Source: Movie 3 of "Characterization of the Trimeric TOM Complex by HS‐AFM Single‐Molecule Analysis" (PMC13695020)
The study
The authors purify the TOM complex, the protein entry gate of the mitochondrial outer membrane, from budding yeast overexpressing its subunits (Tom40-Strep-tag II, Tom22-10×His, others), and image single particles by high-speed atomic force microscopy.

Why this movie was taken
It is an additional independent observation of particles under repeated tapping by the tip. Detergent-solubilised complexes (GDN) sit on APTES-coated mica in buffer at room temperature, expected with the cytosolic side up. There is one panel and no fluorescent marker: colour is height, from 0 (dark) to 13 nm (bright). The printed clock runs from 0.0 to 59.3 s; scale bar 30 nm. Unsure: the caption mentions no additive, but the field size and frame count fit better the settings given for a companion movie (2.5 frames per second, 120 × 84 nm scan, cropped) with anti-PA-tag antibody present, so antibody may be in the sample. No label identifies individual particles.

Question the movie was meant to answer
What shapes do individual particles have, and do they stay the same or change over repeated scanning?

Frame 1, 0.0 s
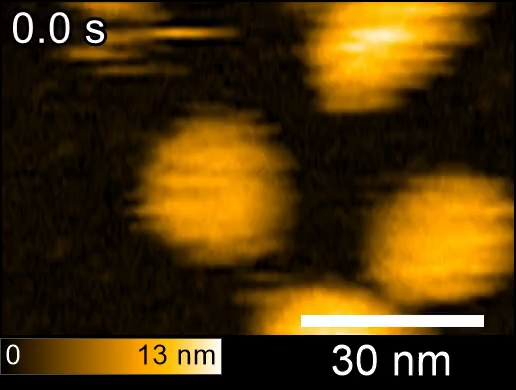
The TOM complex is the main entry gate for proteins made in the cytosol and imported into mitochondria. From other work, each Tom40 β-barrel forms a pore across the outer membrane, Tom22 tethers barrels together and offers a cytosolic docking domain, small Tom5, Tom6 and Tom7 stabilise the assembly, and Tom20 and Tom70 receive precursors. Yeast complexes are known as dimers with two pores and trimers with three, which can interconvert (PMC8041818, PMC9052162). Here there is no membrane or import: GDN belts the hydrophobic surfaces and the complexes adsorb to mica, probably cytosolic side up. Repeated tapping tests whether each assembly keeps its shape, rearranges or breaks up.

At the start, the central and right-hand particles are compact, rounded domes. The central one is about 24 by 22 nm and roughly 7-9 nm high. That exceeds the 12-13 nm of a dimeric core by cryo-EM (PMC7522991), but tip and detergent broaden particles; three-lobed trimers in a companion movie of this study measure about 25 by 21 nm, so a trimer is plausible although no lobes or pores are resolved here. The upper particle and a lower one cut off by the field edge both reach about 12 nm, perhaps from extra receptor domains, bound antibody if present, or clustering. Broken streaks suggest material that is loosely attached or moving during the scan.

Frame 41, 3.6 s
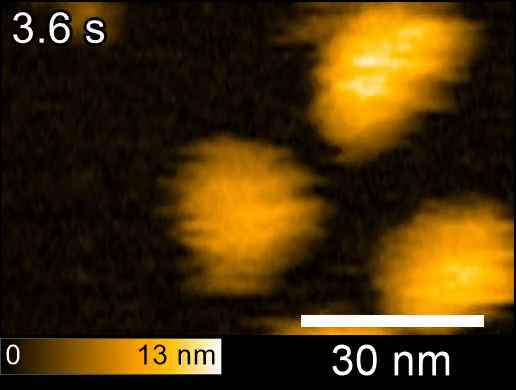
The central TOM particle stays in one piece but proves less firmly held and less rigid than I first described. It remains a round dome until about 2.4 s. By 2.8 s it is irregular, with a narrowed lower part, and at 3.6 s it is still tapered. It also shifts a few nanometres toward the right-hand particle, beyond the drift the whole field shares. Its height is little changed and no fragment separates, so tilting, sliding on the mica or flexing of the assembly and its detergent belt are likelier than subunit loss. Tip pushing could drive any of these, and a lasting conformational change is not yet established.

The right-hand particle keeps its domed outline. Drift brings more of the upper particle into view: it is elongated, with a ridge near 12–13 nm, which fits a larger or clustered assembly, or bound antibody if present. The streaky material appears between the upper and central particles at 0.8 s, then is gone by 1.6 s, as expected of weakly adsorbed molecules.

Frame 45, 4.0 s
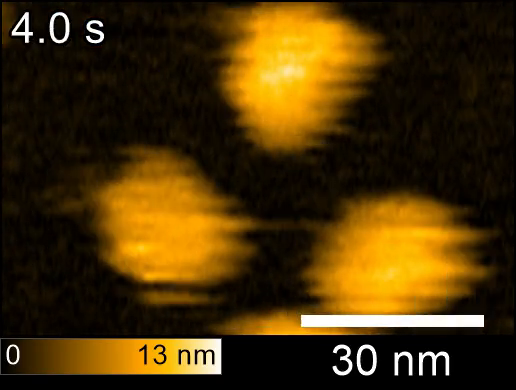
The TOM complexes stay assembled but yield to the tip within a single scan. All three particles jump together by roughly 11-15 nm, so most of that shift is the scan field moving, not migration over the mica. The central particle loses its tapered lower part. It is now narrower at the top, with a sloping flank facing the other two and a small raised spot on its lower side. A taper that disappears this fast fits rocking or flexing of a soft, detergent-belted assembly better than a stable new conformation.

A dark gap of a few scan lines cuts off a thin strip at its lower edge. The complex probably slipped, or the tip briefly lost track of it; a detaching fragment cannot be excluded from one frame. Faint streaks at its sides suggest loose material or dragging.

The upper particle keeps its high crest but looks less elongated and more tapered, so it too may have reoriented. The right-hand one, now almost fully in view, remains a broad dome with ragged edges.

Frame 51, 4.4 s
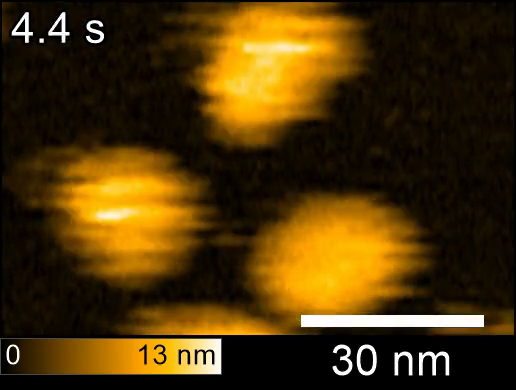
The central TOM complex recovers a rounded outline within one scan, so its deformation at 4.0 s was reversible. The strip that looked cut off at its lower edge is continuous with the body again, which favours a brief slip or lost tip contact over a detached fragment. Its surface is now banded, with a narrow crest near 13 nm spanning only a few scan lines, and the upper particle shows a similar one. Such brief crests probably come from something mobile on top, such as a flexible cytosolic domain or bound antibody if present, or from momentary tip-feedback error; neither shows a stable extra subunit.

The right-hand particle keeps a smooth dome, with ragged lines mainly on one flank. It seems to approach the central one, but the displacement grows from about 5 nm for the upper particle to 10-12 nm for the lowest ones. That gradient suggests uneven drift during the scan, so neither migration nor association is established.

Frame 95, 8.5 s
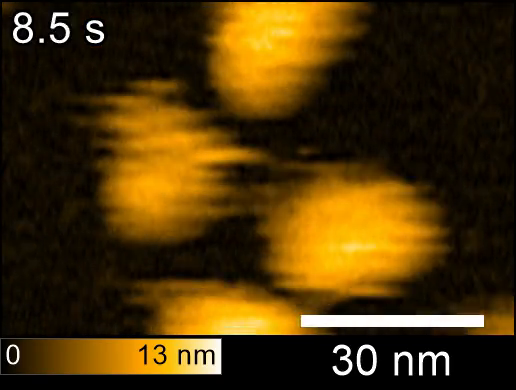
The central TOM complex is now creeping over the mica while holding together, which makes it the most weakly anchored of the three. From about 7.3 s it moves toward the upper particle and ends roughly 5 nm from its earlier place, beyond the slower drift shared by its neighbours and by the lower particle, whose edge has been at the field margin since the start. Tip pushing on a loosely adsorbed, detergent-belted complex is the likeliest driver; the closer spacing is not evidence of association.

Its crest near 13 nm is gone. A lower raised spot lingers to about 5.7 s, then the top flattens to roughly 7-8 nm and the body becomes slightly slimmer, about 24 by 18-20 nm instead of a nearly round 24 by 22 nm. A flexible domain folding down, or tilting, could do this, and movement during the scan could add to the stretch. By 8.5 s its lower part is rounded but the upper part is frayed, so it is still mobile. No fragment clearly leaves.

The right-hand complex remains a broad dome, showing that identical tapping need not deform every particle.

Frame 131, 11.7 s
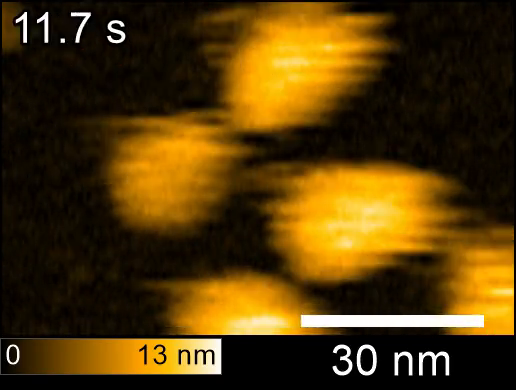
The central TOM complex stops creeping and keeps its height near 7–8 nm, so it has regained a firmer hold on the mica without losing an obvious subunit. Its frayed part rejoins a compact body by 9.3 s, it looks longer again at 10.5–10.9 s, then is only about 19 nm long at 11.7 s. That last shortening is probably not compaction: the upper complex shifts 4–5 nm toward it while the lowest one barely moves, so drift during the scan may compress the image. Its edges touch the upper complex, but no lasting bridge shows binding.

The right-hand complex is less rigid than I said. An uneven crest near 11–13 nm comes and goes from 8.9 s, and by 11.7 s it is stretched and tapered below. Mobile cytosolic domains, bound antibody if present, or rocking could explain this.

A fifth particle at the edge appears to jump several nanometres toward it after 10.9 s, unlike its neighbours, probably sliding under the tip.

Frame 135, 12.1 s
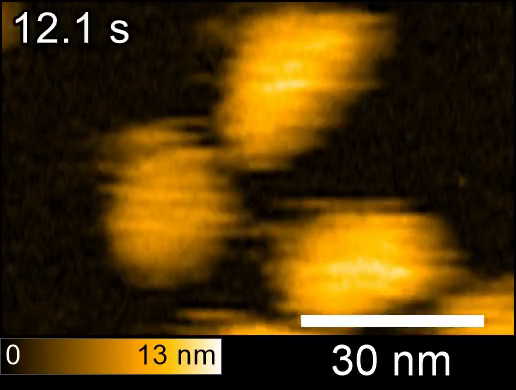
The central TOM complex regains its length within one scan: it goes from about 19 nm to a body of roughly 23 nm, plus a frayed 4–5 nm strip at the end facing the upper particle. Its height stays near 7–8 nm. This supports the earlier reading that the shortening was not compaction. The lower particles all shift together by about 7–9 nm and the upper one by less, so drift during the scan now stretches the image instead of compressing it. The frayed strip exceeds that stretch and resembles the state at 8.5 s, so this complex probably still slips or rocks under the tip.

The right-hand complex loses its tapered lower part and returns to a broad dome, although the scale bar hides part of its lower edge. Its deformation was therefore probably reversible. A crest near 11–12 nm persists as a wider band, so some raised material stays on top. The thin strip along its upper edge probably marks brief slippage or lost tip contact, not a detached subunit.

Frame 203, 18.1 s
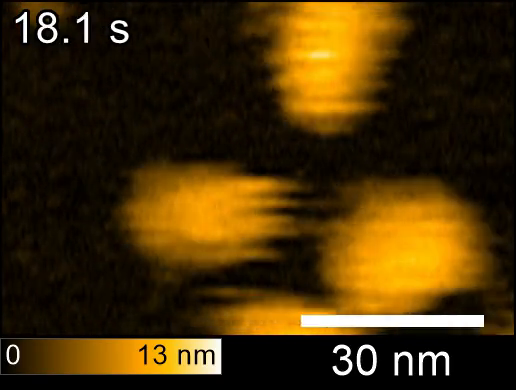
The central TOM complex changes from a rounded body to an elongated one at the end of this interval, while its right-hand neighbour holds its dome. It first fluctuates, about 23 by 18 nm at 14.9 s and round again, about 23 by 22 nm, at 16.9 s. Then at 18.1 s it is about 26 by 16 nm: it narrows along one axis but extends along the other, toward the right-hand complex, with a frayed end. Drift cannot explain this, because the right-hand complex spans the same scan lines unchanged. Height stays near 7-8 nm, so rearrangement of subunits or tilting on the mica is likelier than loss of one.

Loose material is unusually busy around the central complex. Streaks reach its outer flank at 12.5 s, patches pass at 12.9, 15.3 and 16.1 s, and a cap lies on its upper side at 15.3-15.7 s, when its footprint briefly swells. These could be detached proteins or antibody, if present.

The central and upper complexes touch or nearly touch until 14.9 s, then separate clearly, which argues against stable binding. The right-hand complex loses its broad crest by 12.9 s and shows only brief bright bands afterwards, as expected of mobile surface material.

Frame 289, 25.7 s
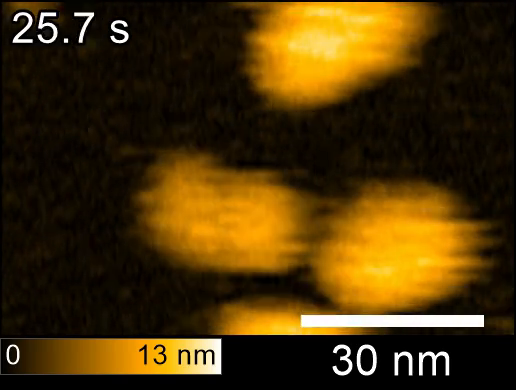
The central TOM complex settles into a lasting elongated form, so the change is more than a passing deformation. Through 20.5 s it is about 28-30 by 17 nm and reaches toward the right-hand complex with a frayed end. By 21.7 s it is drawn out obliquely, lower at about 7 nm, and merges with the right-hand and lower particles. It is bent and narrow at 22.9-24.5 s, and at 25.7 s it still measures about 28 by 17 nm, lying more squarely toward its neighbour. The nearly round outline seen before 18 s does not come back. The right-hand complex keeps its dome and height, so neither drift nor a change in the tip explains this.

In a companion movie of this study, a two-lobed particle left after a trimer loses a subunit is similarly long, roughly 22-30 by 15 nm. The central complex may therefore be opening or rearranging its subunits, but its footprint falls only slightly, to about 360 nm², and no piece is seen leaving. Tilting remains possible, and no barrels are resolved.

The bridges largely clear by 24.5 s, which argues against stable association. The upper complex turns lopsided from about 20.5 s, probably reoriented. The right-hand complex's crest at 20.5 s fades by 23.3 s, again suggesting mobile surface material.

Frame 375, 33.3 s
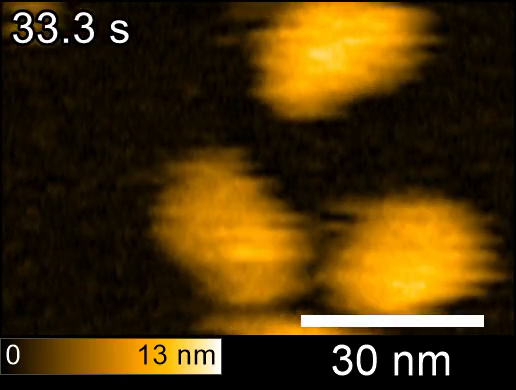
The central TOM complex stays elongated, about 26-29 by 15-18 nm, and what varies is mainly the direction of its long axis. It is narrow and slanted at 26.9 s and through 30.5 s, lies more squarely toward the right-hand complex at 32.1 s, then is slanted again by 32.9-33.3 s. Height stays near 7-8 nm, its footprint holds near 350 nm² and no fragment separates, so one assembly probably pivots between preferred contacts with the mica, perhaps with flexing between subunits. A persistent length nearly twice the width fits subunits lying side by side better than a round, tilting dome, but no barrels or pores are resolved, so a conformational switch is unproven.

The right-hand complex keeps its dome, but raised material near 12-13 nm is visible from 29.7 to 32.1 s, then shrinks to a small spot. Its recurrence in the same region favours a mobile cytosolic domain, or bound antibody if present, over momentary feedback error. Faint bridges to the central complex come and go, so stable association remains unsupported. The upper complex stays lopsided.

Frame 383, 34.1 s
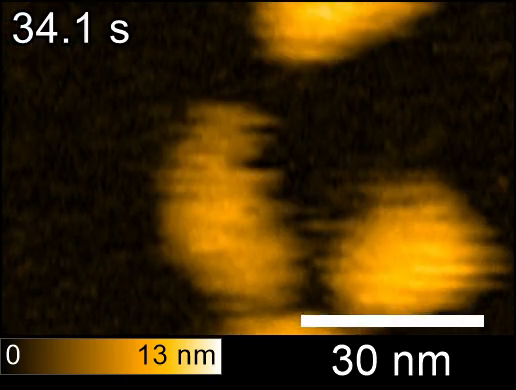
The central TOM complex stays in one piece, and most of its sudden lengthening is probably not real unfolding. It grows from about 25 nm to 33 nm along the slow-scan direction between 33.7 and 34.1 s, but the upper complex shifts about 9 nm the same way, the central complex's near end about 8 nm, the right-hand complex's upper edge only about 3 nm, and the lower edges hardly at all. That gradient is what drift during one scan would produce.

What drift does not explain is the notch that sets off a small lobe at the end facing the upper complex. It appears at 33.7 s, when little else moves, and the same flank is notched again at 34.1 s. The lobe could be a flexing subunit or part of the detergent belt, though slippage under the tip could cut similar gaps; no barrel is resolved. Body height stays near 7–8 nm and the raised band of 33.3 s is gone, so surface material probably moved while the core remained intact.

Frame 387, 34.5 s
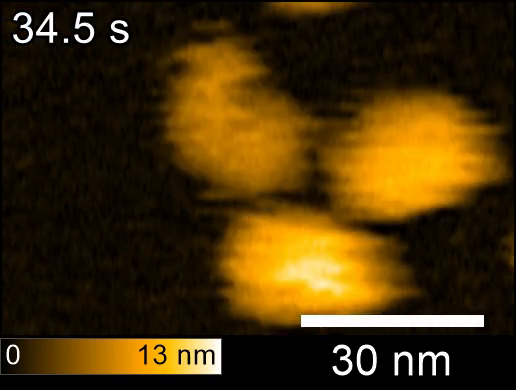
The central TOM complex returns to about 26 nm long in one scan, so its stretch to 33 nm was not unfolding. All the particles shift together toward the upper one, by about 8 nm at the upper complex, 11 nm at the central complex's near end and 18–19 nm at its far end and the lower particle. This gradient fits drift during the scan, now compressing the image.

The small lobe facing the upper complex survives this reversal, set off by a shallower notch on the same flank. That makes a real two-part shape more likely than a chance gap, perhaps a tilted or flexed assembly with its detergent belt, but no barrel is resolved. The body looks slightly lower, about 6–7 nm.

The right-hand complex keeps its dome and loses its bright streaks, as expected of mobile surface material. The lower particle, now almost fully visible, carries a crest near 12–13 nm across many scan lines, so it is probably a larger or clustered assembly, or one carrying receptor domains or antibody. Dark gaps still largely separate the particles.

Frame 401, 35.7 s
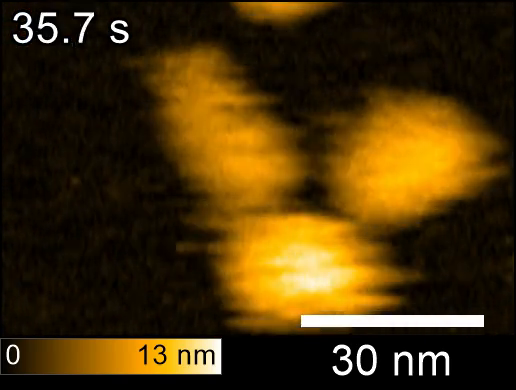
The central TOM complex swings back into its narrow, oblique form within three scans and stays in one piece. The notch and small lobe facing the upper complex are already blurred at 34.9 s and give way to a straight, sloping flank by 35.3 s, so my two-part reading at 34.5 s is weakened. Two slightly raised areas do appear along the body at 35.3 s, but they change by the next scan and cannot be assigned to barrels. Its height is back near 7–8 nm and its neighbours shift only about 1–2 nm, so drift or subunit loss is unlikely. Returning to this slant again favours a preferred tilt or contact with the mica, perhaps with flexing.

A thin strip between it and the lower particle is set apart at 35.3 s, then merges into a bridge at 35.7 s, probably mobile material or slippage rather than binding.

The lower particle keeps its 12–13 nm crest in every scan despite ragged edges, which supports a lasting extra mass. The right-hand complex remains a dome, slightly more pointed on its outer side.

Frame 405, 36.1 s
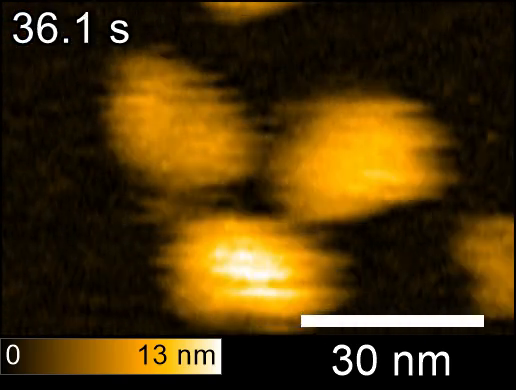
The central TOM complex becomes somewhat shorter and fuller within one scan, from about 31 by 16 nm to 26 by 18 nm, at an unchanged 7-8 nm height, so the assembly stays whole and still elongated. Part of the 31 nm was probably the low bridge to the lower particle, which is now replaced by a gap with only a faint strip; that again favours mobile material or slippage over binding. All particles also shift sideways together, by about 4-6 nm at the upper complex and 8-10 nm at the others, as drift during the scan would do, so small changes in slant are not evidence of rotation.

The lower particle keeps its 12-13 nm crest at the same place on its body, though the outline of the crest changes, suggesting lasting extra mass with a mobile surface. The right-hand complex remains a broad dome with a small raised streak. A particle enters at the edge beyond it, as the field shift would predict, rather than by migration.

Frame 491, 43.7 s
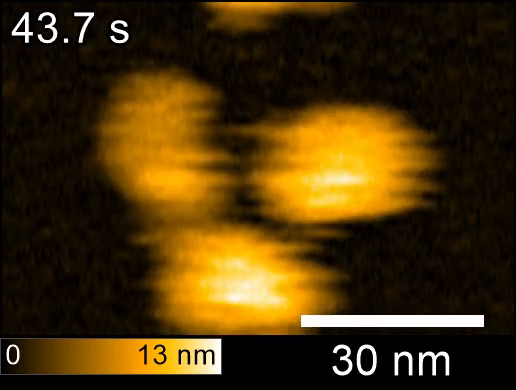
The clearest change is that the particle beyond the right-hand dome is torn from its place within one scan. About 9 nm of it is in view through 38.5 s; at 38.9 s it is gone from there, and irregular streaks run from the right-hand complex's outer flank to the field edge and over the bare mica beyond the lower particle. By 39.3 s these are gone too, while the neighbours hold still to within about 1-2 nm. Field drift therefore cannot account for the loss; the tip probably pushed it along the mica, perhaps briefly against the right-hand complex, and then it left or desorbed.

The central TOM complex stays whole and elongated, about 26 by 17 nm, slanted through 42.9 s and more upright at 43.3-43.7 s. From 38.9 s the half nearest the lower particle tends to stand higher, about 7-8 nm against 6-7 nm. Tilting, flexing between subunits or surface material could produce that unevenness, but no barrels are resolved. Its contact with the lower particle narrows to a thin gap at 39.7 s and later fills with low material, so binding remains unproven.

The lower particle keeps its crest in place, supporting lasting extra mass. The right-hand complex is domed again at once, and its raised spot fades and returns, again consistent with mobile surface domains.

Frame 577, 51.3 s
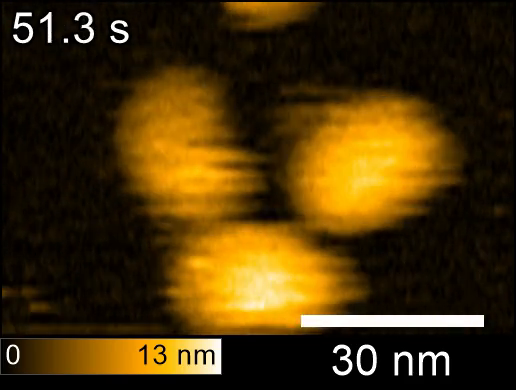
The central TOM complex stays whole but is persistently uneven, as if made of two unlike parts. The half nearest the lower particle stands about 7.5-8 nm high in most scans from 44 to 48 s and 8-9 nm from about 49 s, against 6-7 nm for the other half. That lasting difference fits a raised subunit or bound material better than a brief fluctuation. The raised half also moves on its own. It juts toward the right-hand complex at 47.3 and 48.1 s, is drawn back at 50.1 s, and juts out again from 50.5 s, leaving a notch in the flank. Between 50.1 and 51.3 s it moves about 4 nm while the other half and the neighbours shift only 1-2 nm. Shared drift cannot explain that, so flexing between subunits becomes more plausible. A slip partway through a scan could mimic a hinge, however, and no barrels are resolved.

Bridges to the right-hand complex form and clear, so stable binding remains unsupported. That complex stays domed as its crest fades and returns near 11 nm, while the lower particle keeps its crest, consistent with lasting mass under a mobile surface. Short streaks on the mica at 49.3 and 51.3 s show that some loose material is passing.

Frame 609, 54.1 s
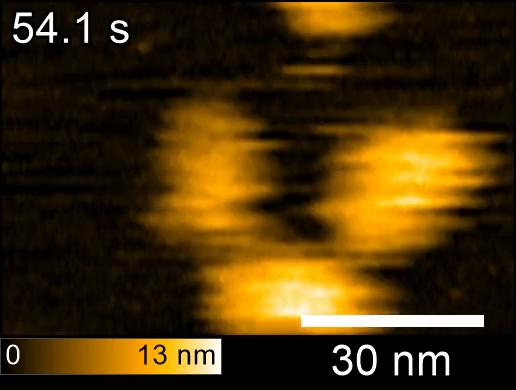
The central TOM complex reverses the swing seen at 51.3 s and stays whole, which fits reversible flexing or rocking better than breakage. Its half nearest the lower particle keeps a foot toward the right-hand complex through 52.5 s, then draws in by 52.9 s. At 54.1 s the body is narrow and upright, and that end flares slightly the other way. Because the foot lasted several scans, a momentary slip is a less likely cause, though tilting on the mica still competes with a hinge between subunits. Height stays near 7-8 nm.

The ragged outlines at 53.7 and 54.1 s say little about the proteins: streaks cross bare mica too, so the tip or its feedback was disturbed, perhaps by loose material. The three main particles also shift together by about 5-7 nm, as field drift would produce. The right-hand complex's new taper and streaky crest may therefore not be real deformation. The lower particle keeps its 12-13 nm crest throughout, again supporting lasting extra mass.

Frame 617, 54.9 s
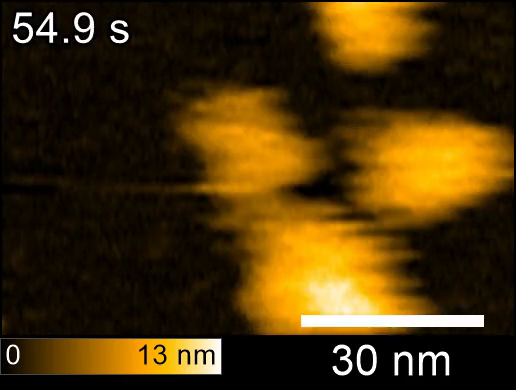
The central TOM complex changes length sharply, but this is not good evidence for unfolding. It grows from about 25 to 30-33 nm at 54.5 s, then returns to a body of roughly 18 nm with a low 4-5 nm tail by 54.9 s. The right-hand complex lengthens and shortens with it, and its footprint at 54.9 s is about a fifth smaller than usual, while the lower particle is flattened and then stretched, so uneven field drift probably contributes much of this. The central body also goes from upright to slanted toward the right-hand complex, at about 7 nm high.

Its low tail reaches the lower particle. It is lower than the raised half that occupied this end until 53.3 s, so a loosened subunit is possible; mobile material could form such a bridge too. No separate piece is resolved, so whether the complex is still whole is uncertain.

The right-hand complex keeps its taper at 54.5 s, after most streaks clear, so tip disturbance alone, as I suggested, may not explain it. By 54.9 s it is a smooth dome and its bright band has faded, consistent with rocking or mobile surface domains. The lower particle's crest persists near 13 nm, again supporting lasting extra mass.

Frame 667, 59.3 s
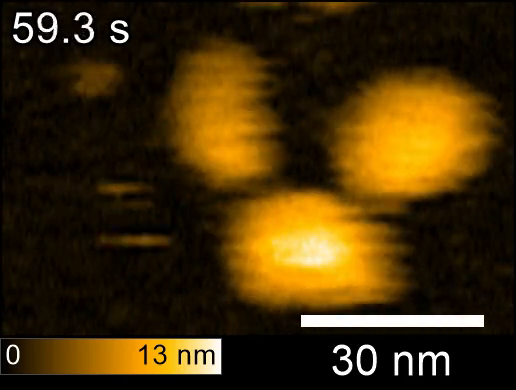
The central TOM complex most likely sheds a subunit-sized piece. At 55.3-56.1 s it is thin and upright, about 26 by 15 nm, with its end tapering onto the lower particle. A small body, about 14 by 11 nm and 6 nm high, appears at that junction at 56.9 s, lies against the central flank at 57.7 s, stands apart at 58.1 s and fades at 58.9 s. At 59.3 s only isolated streaks and a faint patch farther out remain, so it was probably swept away.

The central complex ends smaller than before: about 23 by 15 nm, with a footprint near 260 nm² against roughly 365 nm² at 48-53 s. The right-hand complex loses only about a tenth of its footprint and the lower particle essentially none, so drift or tip change does not explain the whole loss. The small body's footprint, about 115 nm², nearly makes up the difference. These sizes fit a trimer leaving a dimer and a monomer, as companion movies of this study are captioned to show. However, the shrinkage starts by about 55 s, before the body is seen, and no barrel is resolved, so a passing molecule, antibody included, cannot be excluded.

The right-hand complex returns to a full round dome, its raised spot fading after 57.7 s. The lower particle keeps its 12-13 nm crest.

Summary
The TOM complex admits cytosol-made proteins into mitochondria. In other work, Tom40 barrels form its pores, Tom22 tethers them, and dimers and trimers interconvert (PMC8041818, PMC9052162). Here the complexes sit in detergent on mica, so the movie tests mechanical stability rather than import. The central complex begins nearly round, about 24 by 22 nm (0.0 s). It deforms and recovers within one scan (4.0–4.4 s), creeps about 5 nm (7.3–8.5 s) and is round again at 16.9 s. At 18.1 s it elongates and then stays so, about 26–30 by 16–18 nm, while its long axis pivots. Its half nearest the lower particle stands higher and moves by itself (50.1–52.9 s). From about 55 s the complex shrinks. A small body, about 14 by 11 nm, appears beside it at 56.9 s, separates by 58.1 s and is gone by 59.3 s. The right-hand complex mostly stays domed beneath raised material that comes and goes, while the lower particle has a 12–13 nm crest. A particle at the field edge is torn away at 38.9 s.

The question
Largely answered for shape, partly for composition. The right-hand particle is a broad dome throughout (0.0, 33.3, 59.3 s) and the lower one a dome with a lasting crest (43.7, 59.3 s). The central one changes lastingly in two steps: round to elongated at about 18 s with little loss of footprint, then a fall from about 365 to 260 nm² after about 55 s. Over that second step the right-hand footprint falls by only about a tenth and the lower one hardly at all. Trimers in a companion movie measure about 25 by 21 nm and a dimer left in another 22–30 by 15 nm, so trimer to dimer plus monomer is the likeliest reading. It is not proven, because no barrels or pores are resolved here. Uneven drift explains several stretches (34.1–34.5, 54.5–54.9 s).

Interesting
1. The central complex probably loses a subunit late. The small body's footprint, about 115 nm², nearly matches what the complex lost, but shrinkage begins before the body is seen and loose material passes earlier (12.5, 49.3 s). Confidence in release is moderate. Repeats at graded force, with Tom22–Tom40 crosslinking and antibody-free controls, would test it.

2. Elongation precedes the loss by more than 35 s. A trimer may first open or tilt and only later release a subunit; confidence in the order is good, in the mechanism low. Higher-resolution scans that count lobes would distinguish opening from tilting.

3. Neighbours yield differently under the same tapping, and the lower particle's crest, near 12 nm whenever enough of it is in view and clear from 34.5 to 59.3 s, contrasts with the right-hand one's intermittent crest. Composition, clustering, a flexible cytosolic domain or bound antibody could explain this. Antibody-free samples and Tom20, Tom70 or Tom22-domain deletions would test them.

